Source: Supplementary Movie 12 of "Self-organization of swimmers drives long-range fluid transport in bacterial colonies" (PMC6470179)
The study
The authors grow colonies of flagellated bacteria on soft agar, in which most cells have become sessile but some still swim. They film how the motile cells behave and use added tracers to examine fluid flow and material transport in the colony.

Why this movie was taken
It is part of the flow visualisation in an intact, naturally grown colony of wild-type Proteus mirabilis BB2000 (0.6% LB agar, about 24 h, 30 °C, about 85% humidity). Fluorescent microspheres 0.1 µm in diameter were deposited near the colony edge as tracers. One panel combines two signals, both in greyscale: phase contrast shows the colony, and fluorescence shows the microspheres as bright white. The bacteria themselves are not fluorescently labelled. The view is from above, near the colony edge, with a 10× objective. Recording was at 5 frames per s; the file has 340 frames, with the printed clock running from 0 to 339 s (about 1 s per frame). Scale bar 50 µm.

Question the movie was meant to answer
Where, if anywhere, do microspheres deposited near the colony edge go over time, and along what paths?

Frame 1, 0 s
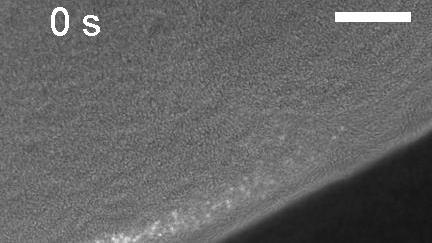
The system is a dense *Proteus mirabilis* colony spread over soft agar, its cells bathed in a thin liquid film that the agar helps keep hydrated. Most cells have become sessile, while a minority still rotate their flagella and swim. Each swimmer pushes on the surrounding fluid, so many swimmers moving in a common direction could drive a sustained current, whereas uncoordinated swimming would mainly stir it. The 0.1 µm microspheres have no propulsion and report how the fluid and its suspended material travel. Diffusion alone could spread such small beads tens of micrometres in several minutes in water, and less in a viscous film, so the telling evidence for transport will be a shared direction and a persistent path.

At the start, the colony forms a continuous cell layer ending at a smooth margin against bare agar; individual cells are not resolved. The microspheres already occupy a band about 20 µm wide running parallel to that margin, roughly 15–35 µm inside it, dense at one end and thinning along the edge. At the thin end a sparse, faint scatter of beads also lies farther inside the colony. This gradient may mean that an edge-following current is already carrying beads from a denser source, but uneven deposition could produce the same pattern. One frame cannot show flow or its direction.

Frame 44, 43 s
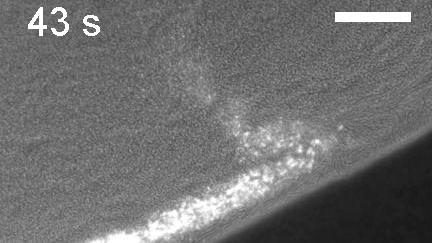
The colony is carrying the microspheres along a defined route, which supports the edge-following current suggested earlier over uneven deposition. Beads fill the lane along the margin from its dense end and load a second arm just inside its far end, clearly by about 14 s. From about 20 s they pass the inner end of that arm and extend deeper into the colony as a faint plume. The visible front covers roughly 70 µm in about 20 s, near 3–4 µm/s and probably an underestimate, because beads must accumulate before they show; free diffusion in water would move them only about 15 µm along any axis. The arm fills at the same time as the far end of the lane, so a sharp turn and doubling back is read from the shape of the route; beads might also cross the narrow gap between the two.

The lane brightens as more beads arrive, yet stays about 20 µm wide, and few enter the outer 10 µm or continue along the margin. Many bright spots in the lane stay in place for 10 s or more, so part of the arriving load is already held by cells or matrix while other beads pass. Collective swimming probably drives this flow. In a companion movie of a whole colony from this study, beads also run one way along the edge, in the same rotational sense; in another, edge cells form two adjacent streams moving in opposite directions. Neither the swimmers nor any channel walls are resolved here.

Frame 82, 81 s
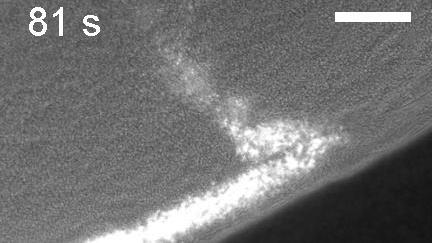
The colony keeps its flow on the same route and loads it with more microspheres, so this looks like a lasting transport path and not a passing swirl. From 43 to 81 s the edge lane, the inner arm and the inward plume all brighten in place, while the turn stays put and few beads pass it along the margin. The plume leaves the turn through a tight neck, then runs inward about 20 µm wide to the limit of the field.

Much of the bead pattern in the lane and arm persists for tens of seconds without shifting. Many visible beads are therefore held on cells or matrix beside a stream that one image per second does not resolve. This also bears on the bead-poor strip, only a few micrometres wide, that separates the outgoing and returning arms. Beads diffusing freely in water would blur it within seconds, but held beads would not, and in a *Bacillus subtilis* swarm whose cells had been killed, nanorods of similar size diffused far more slowly (0.08 µm²/s; PMC6881698). A wall of sessile cells between the arms is possible, but not required. The plume remains much fainter than the turn, so beads may be partly retained there, or the inner supply may still be catching up.

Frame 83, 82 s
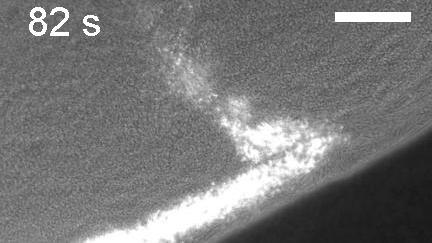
The colony holds its transport route steady over this single second. The edge lane, the sharp turn, the neck and the inward plume all stay in place, and still only sparse beads lie past the turn. At a few micrometres per second, fluid would carry beads less than about 5 µm in this time, too little to redraw the path. Most of the bright bead pattern in the turn and lane also stays where it was, as it did over the preceding seconds, which fits beads held on cells or matrix; the small differences left do not show which beads are moving.

The bead-poor strip between the arms also survives, but one second cannot tell a sessile-cell wall from slow mixing or retained beads. Near the limit of the field, faint beads lie in two patches, which may mean the stream forks deeper in the colony. Bead-free colony brightens in the same step as the beads, so this is an imaging change and not a surge in delivery.

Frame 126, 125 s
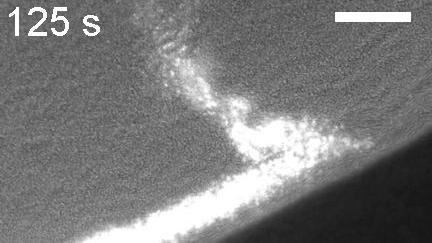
The colony keeps its inward route, but the turn is no longer fixed as I described it earlier. From about 104 s microspheres push past it in a thin wisp, and by 118–125 s this has become a pointed tongue reaching about 15 µm farther along the margin. That advance, under 1 µm/s, is much slower than the initial stream and within reach of free diffusion. Its tapered shape along the edge hints that the current is overshooting or its turning point is shifting, probably as the balance of swimmers there changes, but the swimmers are not resolved.

Meanwhile the returning arm and the start of the plume become more heavily loaded, which favours continued supply over a flow that has stalled. The bead-poor strip persists near the inner notch but fills in toward the apex, so a continuous sessile-cell wall between the arms now looks less likely. A small lobe beside the neck also persists and brightens, perhaps a side pocket or eddy that retains beads.

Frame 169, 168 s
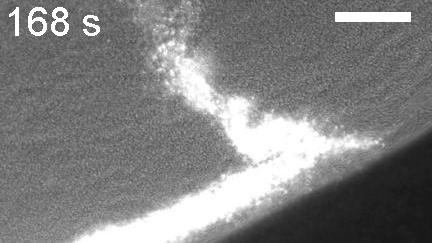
The colony keeps delivering microspheres inward and is now loading the plume more heavily. Brightness builds gradually through the neck and into the plume beyond it, joining them into a nearly continuous dense stream by 168 s. Saturation hides how much more the turn holds. Many bright clusters farther in stay in the same place for tens of seconds, so much of this build-up is probably beads retained on cells or matrix.

The plume's flanks widen by only about 2–6 µm in 43 s. Beads diffusing freely in water could move nearly 20 µm, so they are either walled in, held in place or slowed by a viscous film; the movie cannot separate these. The edge lane also broadens, and separate beads now speckle the outer rim that was nearly empty at first, so some material spreads slowly toward the margin, although glare adds to it.

The tongue past the turn fills in and thickens, but its tip gains only about 7–8 µm, most of it in the first 15 s. This weakens my earlier suggestion of a shifting turn; a slow side path or dead end fits better. The bead-poor strip survives at the inner notch, so a short local barrier remains possible there.

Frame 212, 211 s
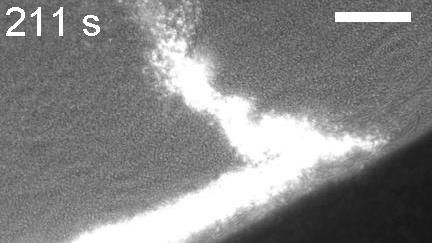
The colony keeps loading the same inward route, with no new branch or change of course. The neck fills until it joins the turn and inner plume in one dense stream, and the plume becomes more populated up to the limit of the field. This build-up is gradual. Beads first spread from the turn to the interior in about 20 s, so a constant supply simply passing through should have levelled off long ago. Either the source is still delivering more, or cells and matrix are retaining beads. The many bright clusters that stay in place favour retention, probably with continued supply, though saturation and glare exaggerate the neck's thickening.

The tongue past the turn grows denser and slightly broader, but its tip gains only about 3 µm. This strengthens the dead-end reading, through packed sessile cells or through beads sticking where they arrive. The colony flanking the plume stays almost bead-free, so transport remains confined. In contrast, the rim between the lane and the margin keeps filling with separate beads, so the lane leaks outward slowly. The bead-poor strip is down to a few gaps near the inner notch, leaving little evidence for a barrier there.

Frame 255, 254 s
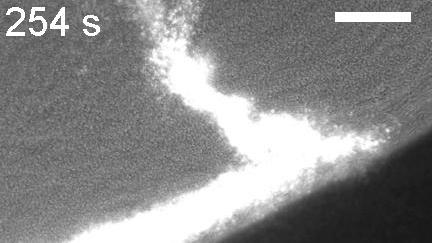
The colony is still storing microspheres in the deeper part of the route, although nearer the edge the pattern looks almost steady. The lane and turn are too saturated to judge, and the neck thickens only slightly, but the plume beyond it brightens by about a quarter between 211 and 254 s, and by about half at the limit of the field. Beads are therefore still arriving there, with many held on cells or matrix, although this frame cannot separate flow from storage. Near the limit of the field the plume still shows two strands, keeping a deeper fork possible.

The bead-poor strip has almost closed, so any barrier between the arms was at most short or leaky. The tongue's dense tip has stalled, but at about 242 s a bright cluster appears abruptly some 5 µm beyond it, slightly inward, and then stays put. My dead end is therefore probably leaky, letting occasional beads through before they lodge. A faint speck about 45 µm to the plume's side appears around 232 s and stays put, perhaps trapped beads, with no visible path leading there.

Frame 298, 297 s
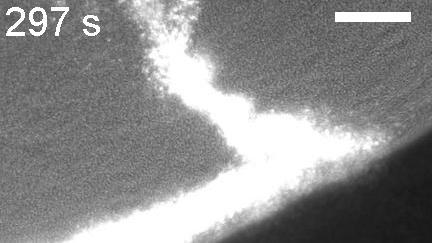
The colony keeps its main edge, turn and inward route, while its deeper stretch still gains microspheres. By 297 s the plume is about a fifth brighter, the two strands near the limit of the field are about half brighter with a bead-poor gap between them, and one flank has spread sideways by about 3–6 µm. The neck hardly changes, so the route looks established but not at steady state deeper in: beads are probably still arriving there, with many retained.

A few more faint specks now lie beside the plume on that flank, roughly 20–45 µm away, and others appear near the limit of the field. The speck I thought was trapped looks dimmer and streaked in this frame but has not left its place, which still fits beads that are held. The new beads could have leaked sideways or returned along a weak path out of view; no connecting stream is visible.

Past the turn, the tongue's dense tip remains stalled. The cluster beyond it held its place until about 257 s and was then gone within a few seconds without forming a stream, so beads can lodge and be released, and any leak there is minor.

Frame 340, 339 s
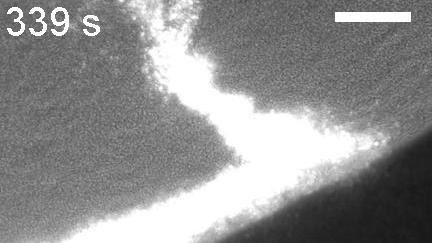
The colony ends the movie with the course of its transport route settled: the microspheres hold the same edge lane, turn, neck and inward plume, and the tongue's dense tip gains no clear ground. Storage is not quite finished, because the two strands at the limit of the field still brighten by about a fifth after 297 s while the plume before them nearly levels off. Saturation hides whether beads still stream through the dense parts, so a lasting route does not prove equally fast flow now.

The faint bead group about 45 µm beside the plume stays within roughly 3 µm for 42 s, when beads free in water could diffuse about 20 µm. It is therefore probably held by cells or matrix. Nearby specks do change position, and a patch appears around 311 s near the limit of the field, shifts and weakens. These suggest slight bead exchange beside the plume, but no source path is visible.

Overall, beads travelled along the edge and then inward along a confined path, and many stayed along it. Collective swimming remains the likely driver, though unseen here.

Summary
The *Proteus mirabilis* colony is a dense, mostly sessile layer in a thin liquid film, with a motile minority able to push fluid. Passive microspheres report where that fluid carries material. At 0 s they lie in a band inside the margin, with a sparse scatter where the route will turn. An inner arm loads by about 14 s, and from about 20 s beads spread inward, the visible front covering roughly 70 µm in about 20 s (3–4 µm/s, probably an underestimate), well beyond free diffusion. The colony keeps this route to 339 s while loading it: the lane and turn fill by 81 s, the neck and plume by 168–254 s, and the deepest strands still brighten at the end. Many bright spots stay in place for tens of seconds, so much of the visible signal is stored beads. A tongue past the turn appears from about 104 s and nearly stalls after about 168 s. Collective swimming is the probable driver, but swimmers and channel walls are unresolved. Saturation hides whether late flow stays as fast.

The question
Microspheres travel along the margin, about 15–35 µm inside it, turn sharply into an inner arm, pass a tight neck and move inward in a confined plume that leaves the field. This fits the crack-like conduits named in the authors' caption, though no crack is resolved here. A minor tongue continues a short way along the edge, and the outer rim slowly gathers beads. The movie answers clearly for the route: 0 s shows the early band, 14–43 s the turn and first inward stream, and 81, 168, 254 and 339 s the same path. It answers only partly for destination and late speed, because the plume exits and the beads saturate, and it does not prove whether beads round the turn or cross the narrow gap. It does not show what drives the flow or whether beads return to the edge.

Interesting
The current turns sharply inward although the margin shows no obvious obstacle there. In this study's companion movies, beads run one way along the edge of a whole colony for more than a millimetre, and edge cells of another colony move in two adjacent opposite streams. A conduit opening off the edge stream could divert it here, or packed cells might block the lane. I am sure of the turned route and unsure of the cause. Labelling a few motile cells and depositing beads on both sides of the turn would separate these.

The neck and plume keep loading long after the first beads cross, and many clusters stay in place. Cells or matrix probably retain material, so the route stores cargo as well as carrying it. I am fairly sure of the retention and unsure of its share; a brief bead pulse, beads of different surface chemistry and bleaching recovery would separate it from continuing supply.

The margin away from the beads does not advance during transport, and beads reach the outer rim only slowly (from about 80 s on, partly glare). Circulation may therefore run without expansion, with a poorly mixed rim. I am fairly sure of the first and less of the second; sparser beads and longer edge tracking would test both.

